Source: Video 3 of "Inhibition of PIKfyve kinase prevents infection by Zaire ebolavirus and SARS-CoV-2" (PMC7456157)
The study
The authors use VSV chimeras carrying other viruses' envelope proteins to test how small-molecule inhibitors of PIKfyve, an endosomal lipid kinase, affect virus traffic, entry and infection in cultured cells.

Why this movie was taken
It compares live human astroglial SVG-A cells without (left) and with (right) 5 µM Apilimod, a PIKfyve inhibitor. The cells are gene-edited so that NPC1, a late endosomal-lysosomal protein and the Zaire ebolavirus receptor, carries a dye-labelled Halo tag (red). The virus is VSV-MeGFP-ZEBOV (MOI = 3), with the Zaire ebolavirus glycoprotein and eGFP fused to the matrix protein (green). Green reports incoming particles as spots, and also MeGFP released from particles or newly made; the authors use signal at the nuclear margin to score release. The legend does not mention cycloheximide, the protein synthesis blocker named for the other videos. Spinning disk confocal, maximum projection of four sections 0.25 µm apart, every 3 s for 3 min, about 5 h post-infection. No clock or scale bar is visible.

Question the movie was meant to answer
Where are the green virus signal and the red NPC1 compartments in each condition, and do they differ with Apilimod?

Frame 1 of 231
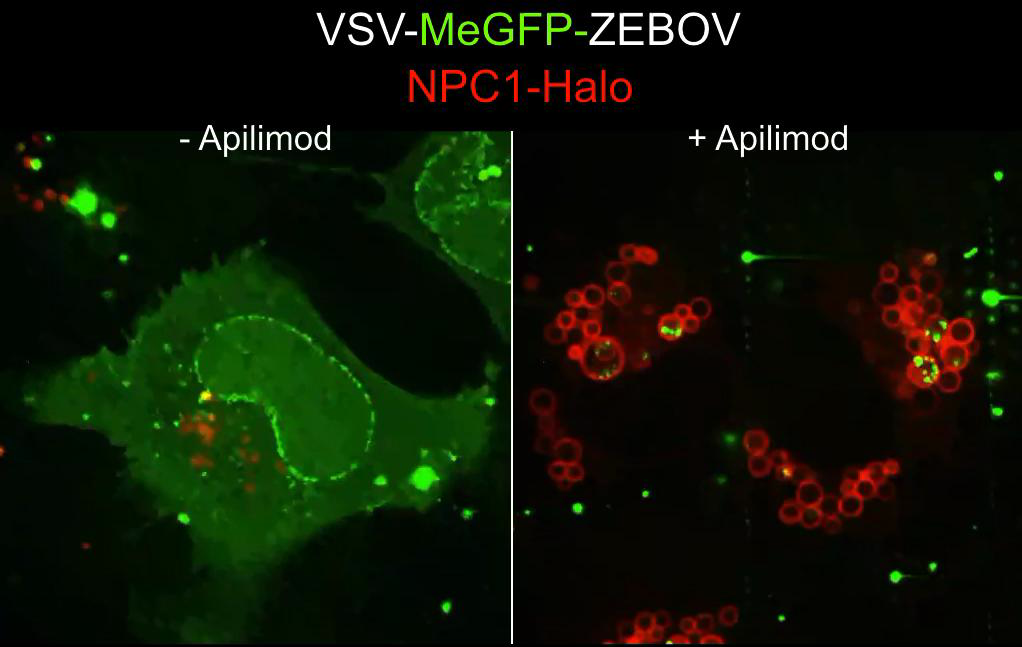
These SVG-A cells are meeting a virus that must reach a particular organelle to get in. From other work, Ebola glycoprotein carries particles by endocytosis into late endosomes and lysosomes, where cathepsins trim it so it can bind NPC1 and drive membrane fusion. Freed matrix protein can then reach the nuclear envelope, where VSV M binds nuclear pore components. PIKfyve makes PI(3,5)P2, a lipid these organelles need for fission and ion balance. The experiment asks which step fails without it.

About 5 h in, the untreated cell has passed the entry barrier: MeGFP fills its cytoplasm and nucleus and beads along the nuclear margin, while NPC1 sits in small compartments clustered by the nuclear indentation. So much diffuse MeGFP probably includes newly made protein, since no synthesis block is mentioned.

In the Apilimod-treated cells, NPC1 outlines swollen, fluid-looking vacuoles around dark areas that are probably nuclei. Several vacuoles hold clustered MeGFP spots within their NPC1 boundary, yet neither cytosol nor nuclear margin shows detectable signal. Virus has therefore reached NPC1-bearing compartments but appears retained there, which argues against a simple failure of uptake or delivery. One frame cannot separate blocked fusion from failed release after fusion.

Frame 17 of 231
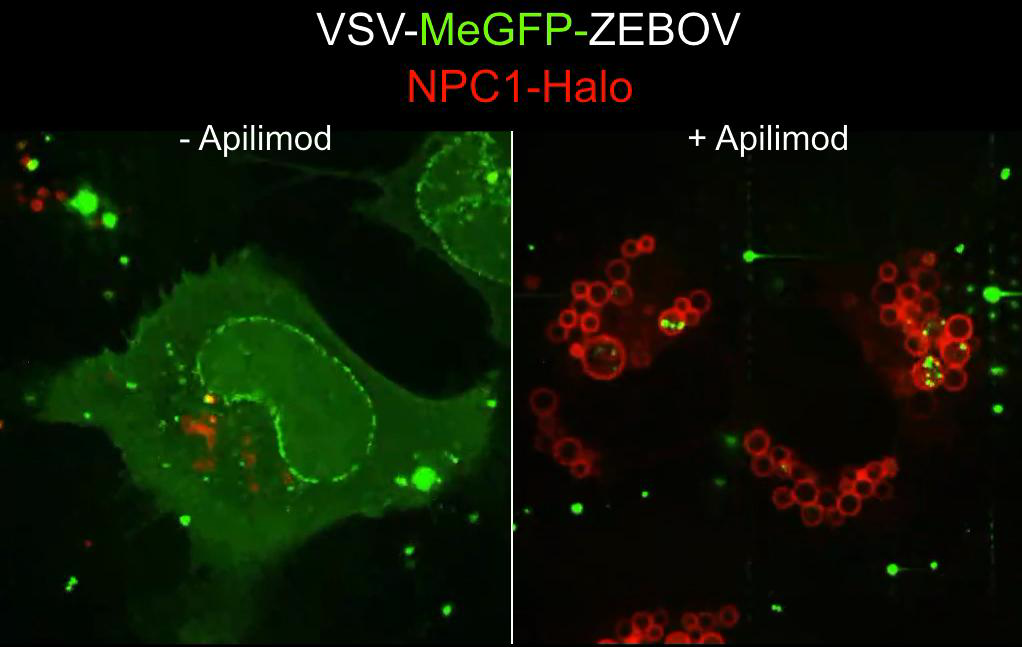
In the Apilimod-treated cells, the trapped virus moves within the vacuoles without leaving them. In the largest vacuole, MeGFP spots that lay mostly near the NPC1 boundary and around a faint inner NPC1 ring thin out almost completely, then show again toward the middle. The outline keeps its size while the inner ring blurs. A spot in a small compartment beside it flickers and is lost from view within about ten seconds. The spots in two brighter vacuoles also regroup while staying inside the boundary. This shuffling looks like particles or small clumps drifting in a fluid lumen and through the imaged slab, though some could ride on internal vesicles. Spots this mobile are probably not fixed to the limiting membrane, which leans toward a block before fusion with it, without proving one.

Most vacuoles only jostle, so the swelling is an established state, although some rings in a separate small group blur and shift. No MeGFP appears in the cytosol or at a nuclear margin.

In the untreated cell, small NPC1 compartments shift and change shape beside the nucleus, while the MeGFP-marked nuclear margin holds its place, as expected if release happened earlier.

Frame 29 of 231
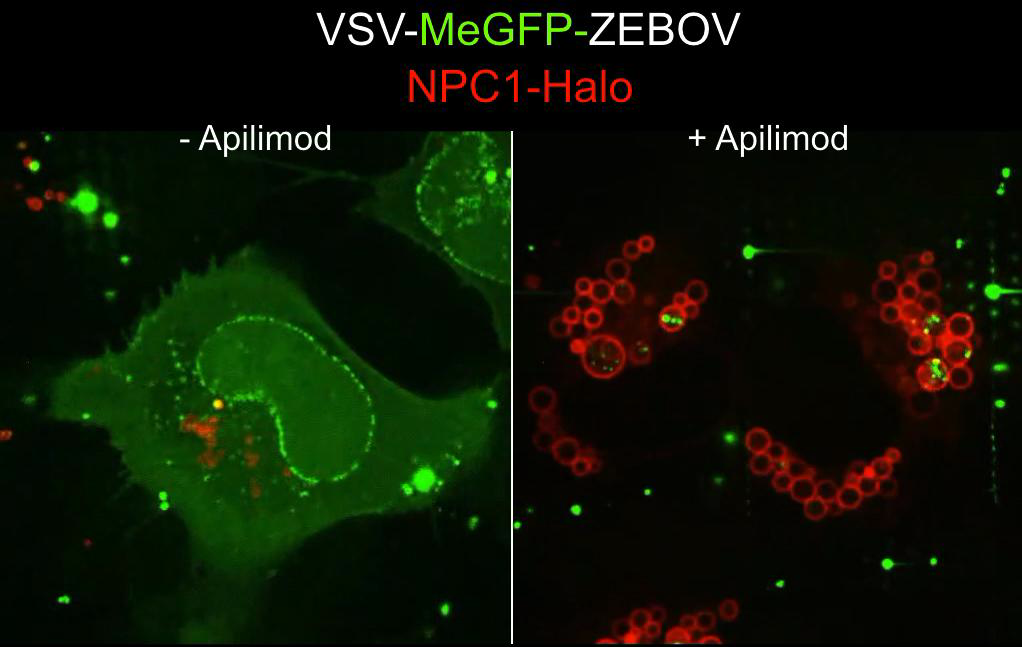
The untreated cell still carries some virus in an NPC1 compartment even though its infection is well advanced. One small body holds MeGFP and NPC1 together while it travels about its own width into the nuclear indentation within 18 s. The joint movement makes shared cargo likelier than a chance crossing. It may contain unfused particles or M protein awaiting degradation. Reaching NPC1 is therefore common to both conditions; what differs is whether MeGFP also gets out. Most other cytoplasmic MeGFP spots lack NPC1, and more of them show than before; they could be incoming particles elsewhere, new viral assemblies or spots moving into focus. A clump at the cell's edge tumbles and slides along it by roughly two of its own lengths, so it is held only loosely at the surface.

In the Apilimod-treated cells, spots keep regrouping within the vacuoles, and MeGFP shows again in the small compartment beside the largest one, where it was first seen at frame 1. Its return fits drift through the imaged slab; transfer between the two was not seen. Still no nuclear margin lights up, although less than twenty seconds is short for detecting rare release.

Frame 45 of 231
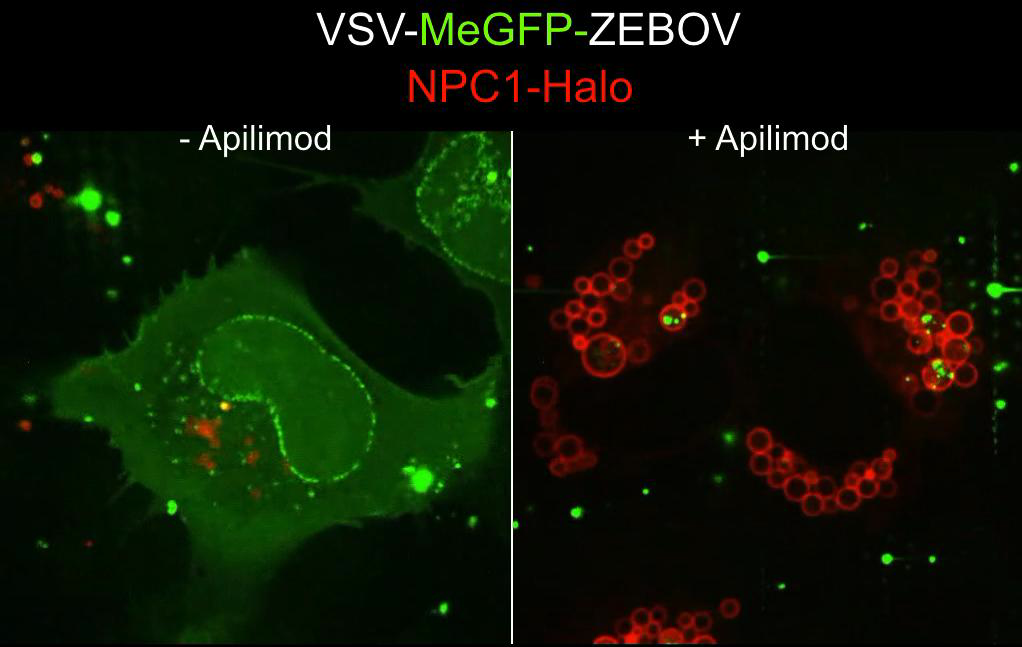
In the Apilimod-treated cells, the virus still explores its vacuoles without detectable escape. In one bright vacuole, the outermost MeGFP spot of a row drops from view, then MeGFP reappears over the NPC1 boundary and stays there, apart from its neighbours. At least some trapped material probably reaches the membrane where fusion would occur. Overlap in a projection cannot prove contact, and touching the membrane is not fusion. The spots in the small compartment beside the largest vacuole disappear, while a new spot shows in a dim NPC1 compartment at the edge of the crowded cluster; both fit passage through the imaged slab. Release from a few particles might be too dilute to see, but no nuclear margin lights up. Some vacuoles in the separate small group shift and overlap without clear fusion or fission.

A thin, curling fold filled with MeGFP appears where the untreated cell meets its neighbour. Its free tip shows before its base and the rest within seconds, so it probably swung into the imaged slab rather than growing outward. A fainter sheet then joins it to the untreated cell, so it is probably that cell's actin-driven ruffle. The nuclear-margin MeGFP and the body shared with NPC1 persist.

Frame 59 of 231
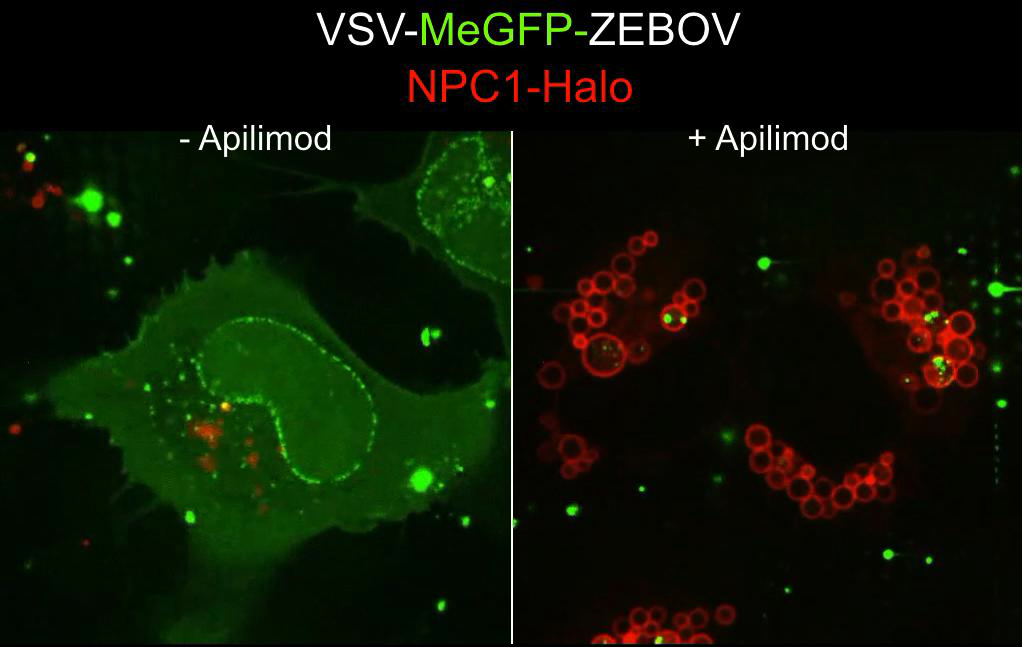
In the Apilimod-treated cells, a swollen vacuole travels as an intact organelle while the virus elsewhere stays sealed in. One NPC1 ring leaves the separate small group and moves slightly more than its own diameter toward the largest vacuole within about 9 s, then stops. It looks doubled on the way because it moves between the projected sections, and it keeps its size, which argues against fusion. A faint NPC1 strand then trails toward the group it left, probably a membrane tether, so a swollen compartment can apparently still be transported.

MeGFP returns to the small compartment beside the largest vacuole for two images, is lost, then shows faintly again. This recurrence supports spots drifting through the imaged slab and weakens loss by release or degradation. In the bright vacuole, the spot over the NPC1 boundary stays at that edge for about twenty seconds while its neighbours shift. It may be bound to the membrane or resting against it, but it does not spread or vanish, so proximity alone has not produced visible release.

The untreated cell's curling fold flattens back toward its margin. Its nuclear-margin MeGFP and the body shared with NPC1 persist, so the contrast in release is unchanged.

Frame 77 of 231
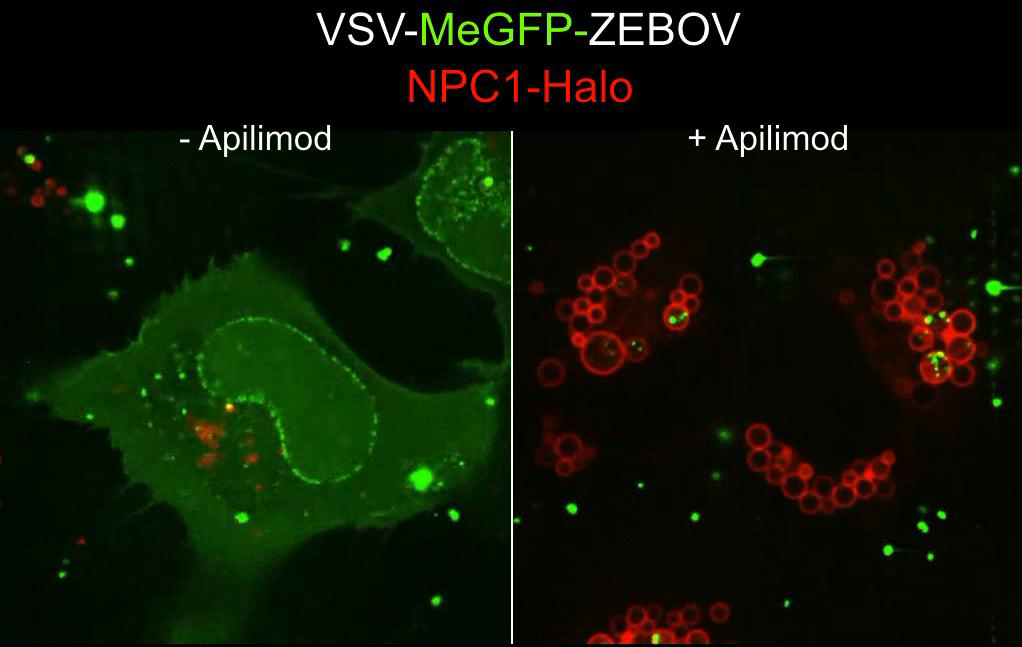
In the Apilimod-treated cells, the virus remains confined while continuing to rearrange inside its vacuoles. Several MeGFP spots now show in the small compartment beside the largest vacuole, while almost none are visible for a time in the largest one itself. This looks like an exchange between the two, but the vacuoles keep separate NPC1 outlines and no spot is seen crossing, so independent drift through the imaged slab remains simpler. In the bright vacuole, the two main spots draw slightly closer together, and in the crowded cluster they redistribute within the lumen. The lone spot in the dim compartment at the cluster's edge fades as that compartment's outline blurs, more likely defocus than release. Nothing diffuses outward, and no nuclear margin brightens.

In the untreated cell, the MeGFP nuclear margin and the body shared with NPC1 keep their places. The two-lobed clump that has been tumbling at the cell's edge now crosses onto the cell's outline and travels along it for several of its own lengths. It is probably drifting over the surface rather than being carried as endosomal cargo. Similar clumps pass through the cell-free space, so not every MeGFP spot is virus entering a cell. A thin MeGFP-filled fold shows again in the gap facing the neighbour.

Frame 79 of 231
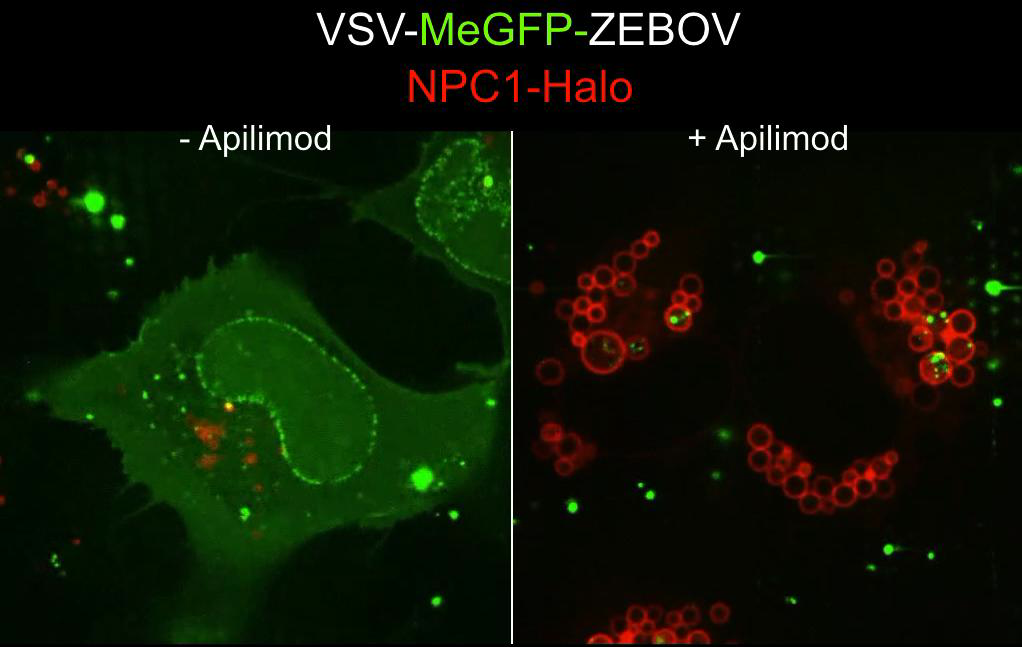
Over this one step of about 3 s the virus in the Apilimod-treated cells stays confined by its vacuoles, and virus outside the cells shows what a lack of confinement looks like. Several MeGFP clumps in the cell-free space vanish or appear elsewhere at once, as expected for material floating through the imaged slab. The spots inside the largest vacuole, its small neighbour and the bright vacuole only rearrange within their NPC1 outlines, so the limiting membrane probably holds them there. A few clumps outside cells stay put, perhaps stuck to the coverslip.

In the small, separate vacuole group, one NPC1 ring comes sharply into view where there was only haze. It probably moved into the slab, since a new vacuole would be unlikely to form at full size this quickly.

The thin MeGFP-filled fold in the gap beside the untreated cell, in view again since shortly before, straightens. It fits repeated ruffling, although it may simply have swung into focus. The nuclear-margin MeGFP is unchanged.

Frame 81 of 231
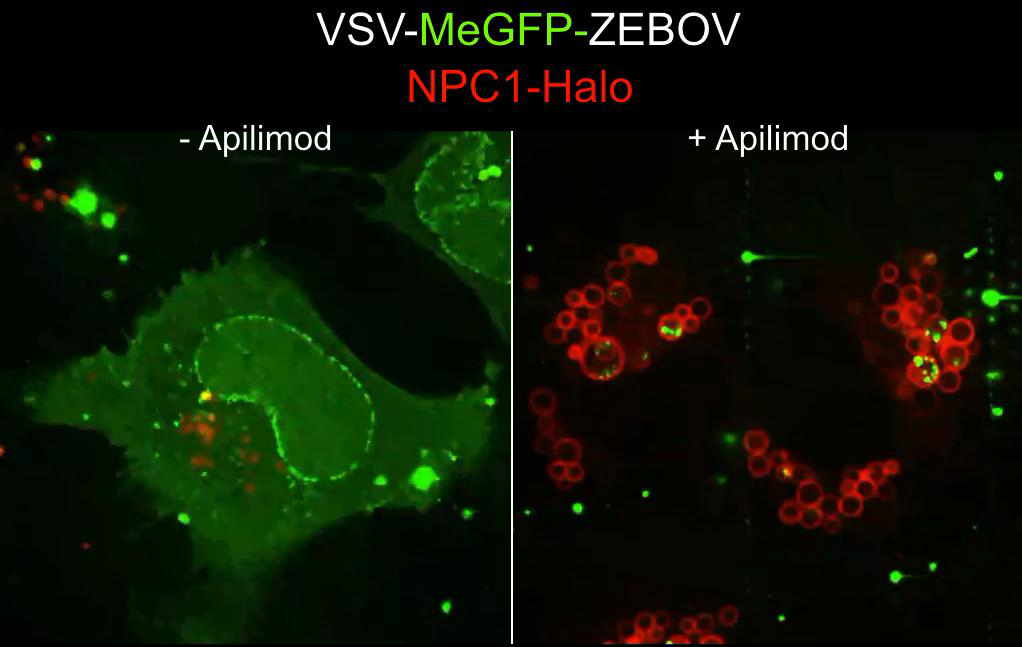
The cells have not changed state here: the recording starts again, and both conditions return to the arrangement seen at frame 1. Vacuoles, luminal spots, cell edges and even free extracellular clumps all match their opening positions at once, which no biological process would restore. The pass just finished holds 40 different images, or about 2 min at 3 s per image.

The shift from the end of the pass to its start still shows how much the system had moved. In the Apilimod-treated cells, the vacuole chain by the nucleus had closed into a tighter curve, one vacuole had left the separate small group, and the spots around the inner NPC1 ring of the largest vacuole had scattered. A MeGFP spot overlapping NPC1 in the chain was bright at the start and had faded by the end. None of these changes brought MeGFP to the cytosol or a nuclear margin.

In the untreated cell, the body sharing MeGFP and NPC1 had moved into the nuclear indentation, while the nuclear-margin MeGFP was present at both ends.

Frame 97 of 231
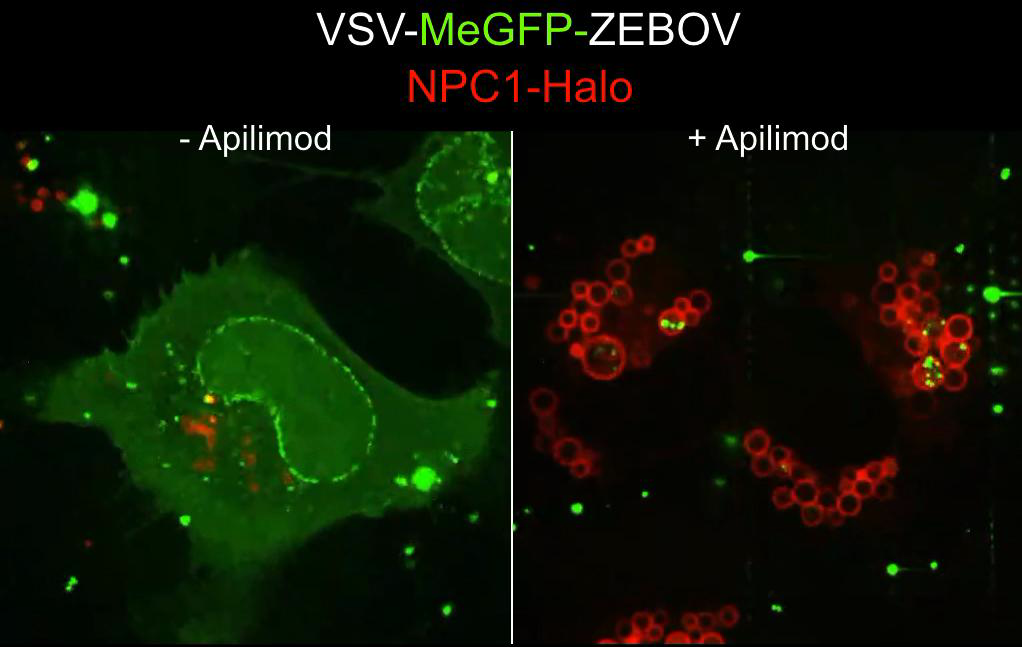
This stretch repeats the opening images, so it adds no new event, but it gives a second look at how the virus in the largest Apilimod-induced vacuole is lost from view. MeGFP spots thin out and dim together with the faint inner NPC1 ring, while the outer NPC1 outline stays the same size. Internal membrane, or an overlapping vacuole, has therefore probably shifted with the spots out of the imaged slab, and some virus may be associated with that inner membrane rather than free in the lumen. MeGFP also fades from the small compartment beside it and, more slowly, from its overlap with NPC1 in the chain.

Release, degradation or bleaching could each dim a spot, but MeGFP in the bright vacuole stays strong, merely regrouping into a row, and no cytosol or nuclear margin brightens. In the separate small group, rings blur without a neighbour enlarging, more likely through defocus than fusion.

In the untreated cell, NPC1 compartments gather into a more elongated patch, and the nuclear-margin MeGFP persists.

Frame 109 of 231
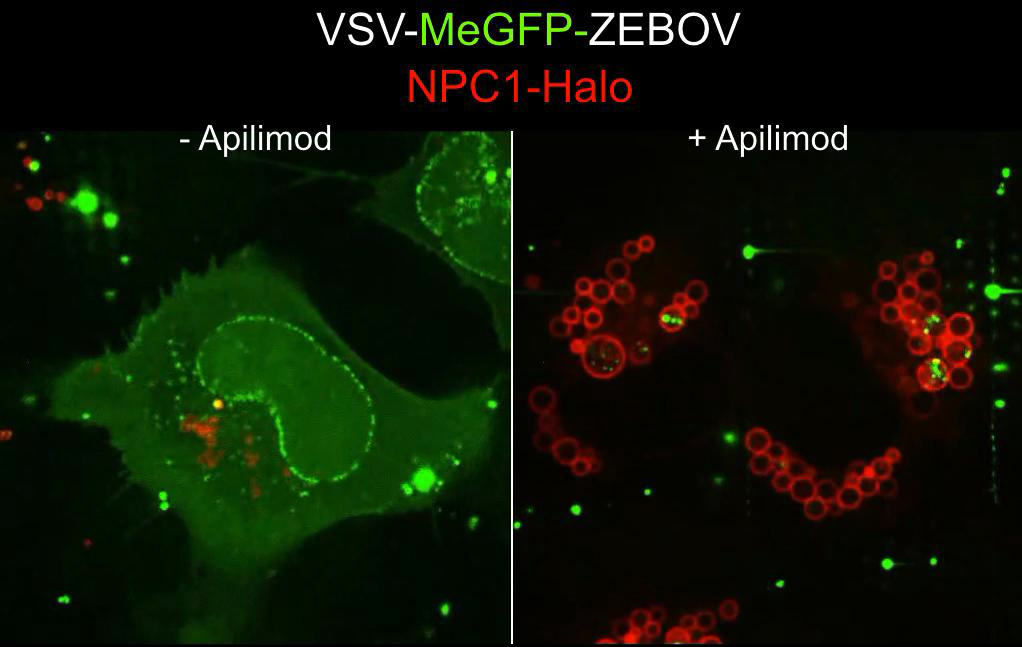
These are again images already seen, those between frames 17 and 29, so the return of virus to view here is the same return and not a second one. MeGFP spots reappear in the largest vacuole and in the small compartment beside it after having faded. Since the same compartments lose and regain signal, drift through the imaged slab explains the dimming better than release, degradation or bleaching. Other spots redistribute within the crowded cluster, and the row in the bright vacuole persists. The vacuole chain by the nucleus closes up, but its members keep separate outlines. No cytosolic or nuclear-margin MeGFP appears.

The untreated cell's body carrying MeGFP and NPC1 moves toward the nuclear indentation by about its own width, with the two signals remaining together all the way. This steady, directed path looks more like cytoskeletal transport than free drift, though the cytoskeleton is not labelled. Its MeGFP does not disperse, so release from it is not seen. The two-lobed clump tumbles and slides along the cell edge.

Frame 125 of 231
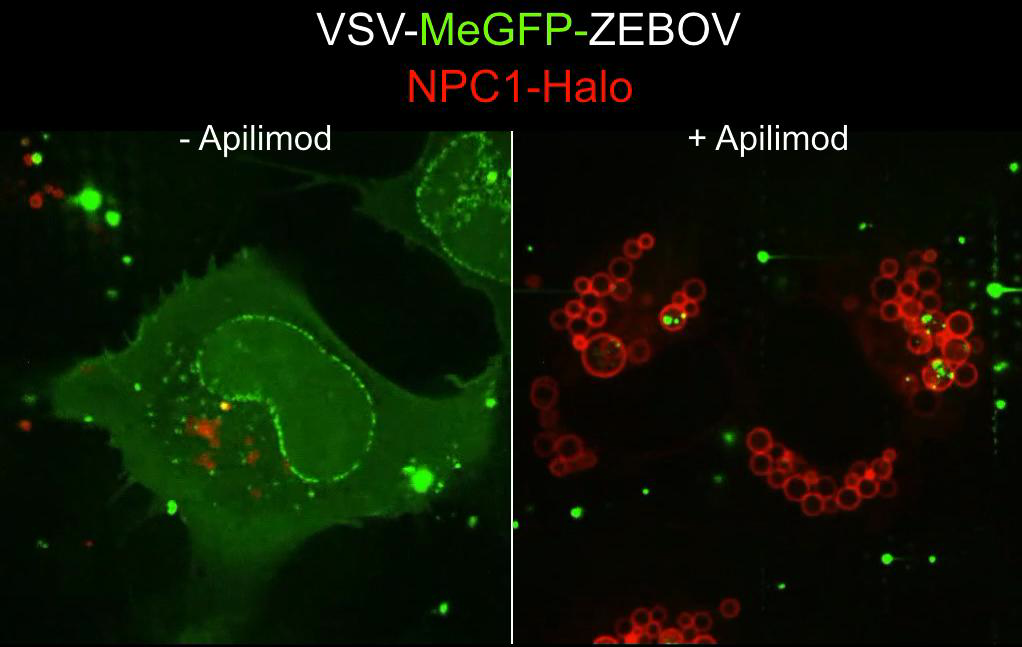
The same passage as frames 29 to 45 plays again, and it remains one observation of virus near the vacuole membrane. In the bright vacuole, the outermost MeGFP spot of the row is lost from view for a few images before MeGFP shows over the NPC1 boundary. Because of that gap, the spot cannot be followed to the membrane; it may be the same material carried round the lumen in depth, or a different clump. The overlap cannot show NPC1 binding or fusion, and no MeGFP spreads outward.

Spots vanish from the small compartment beside the largest vacuole. In the crowded cluster, a spot comes into view over faint NPC1 haze away from the sharp rings, probably inside an out-of-focus vacuole. No nuclear margin brightens.

The curling MeGFP-filled fold beside the untreated cell is the one seen before, so it is not evidence of repetition. Its body carrying both MeGFP and NPC1 moves slightly farther into the nuclear indentation and remains compact.

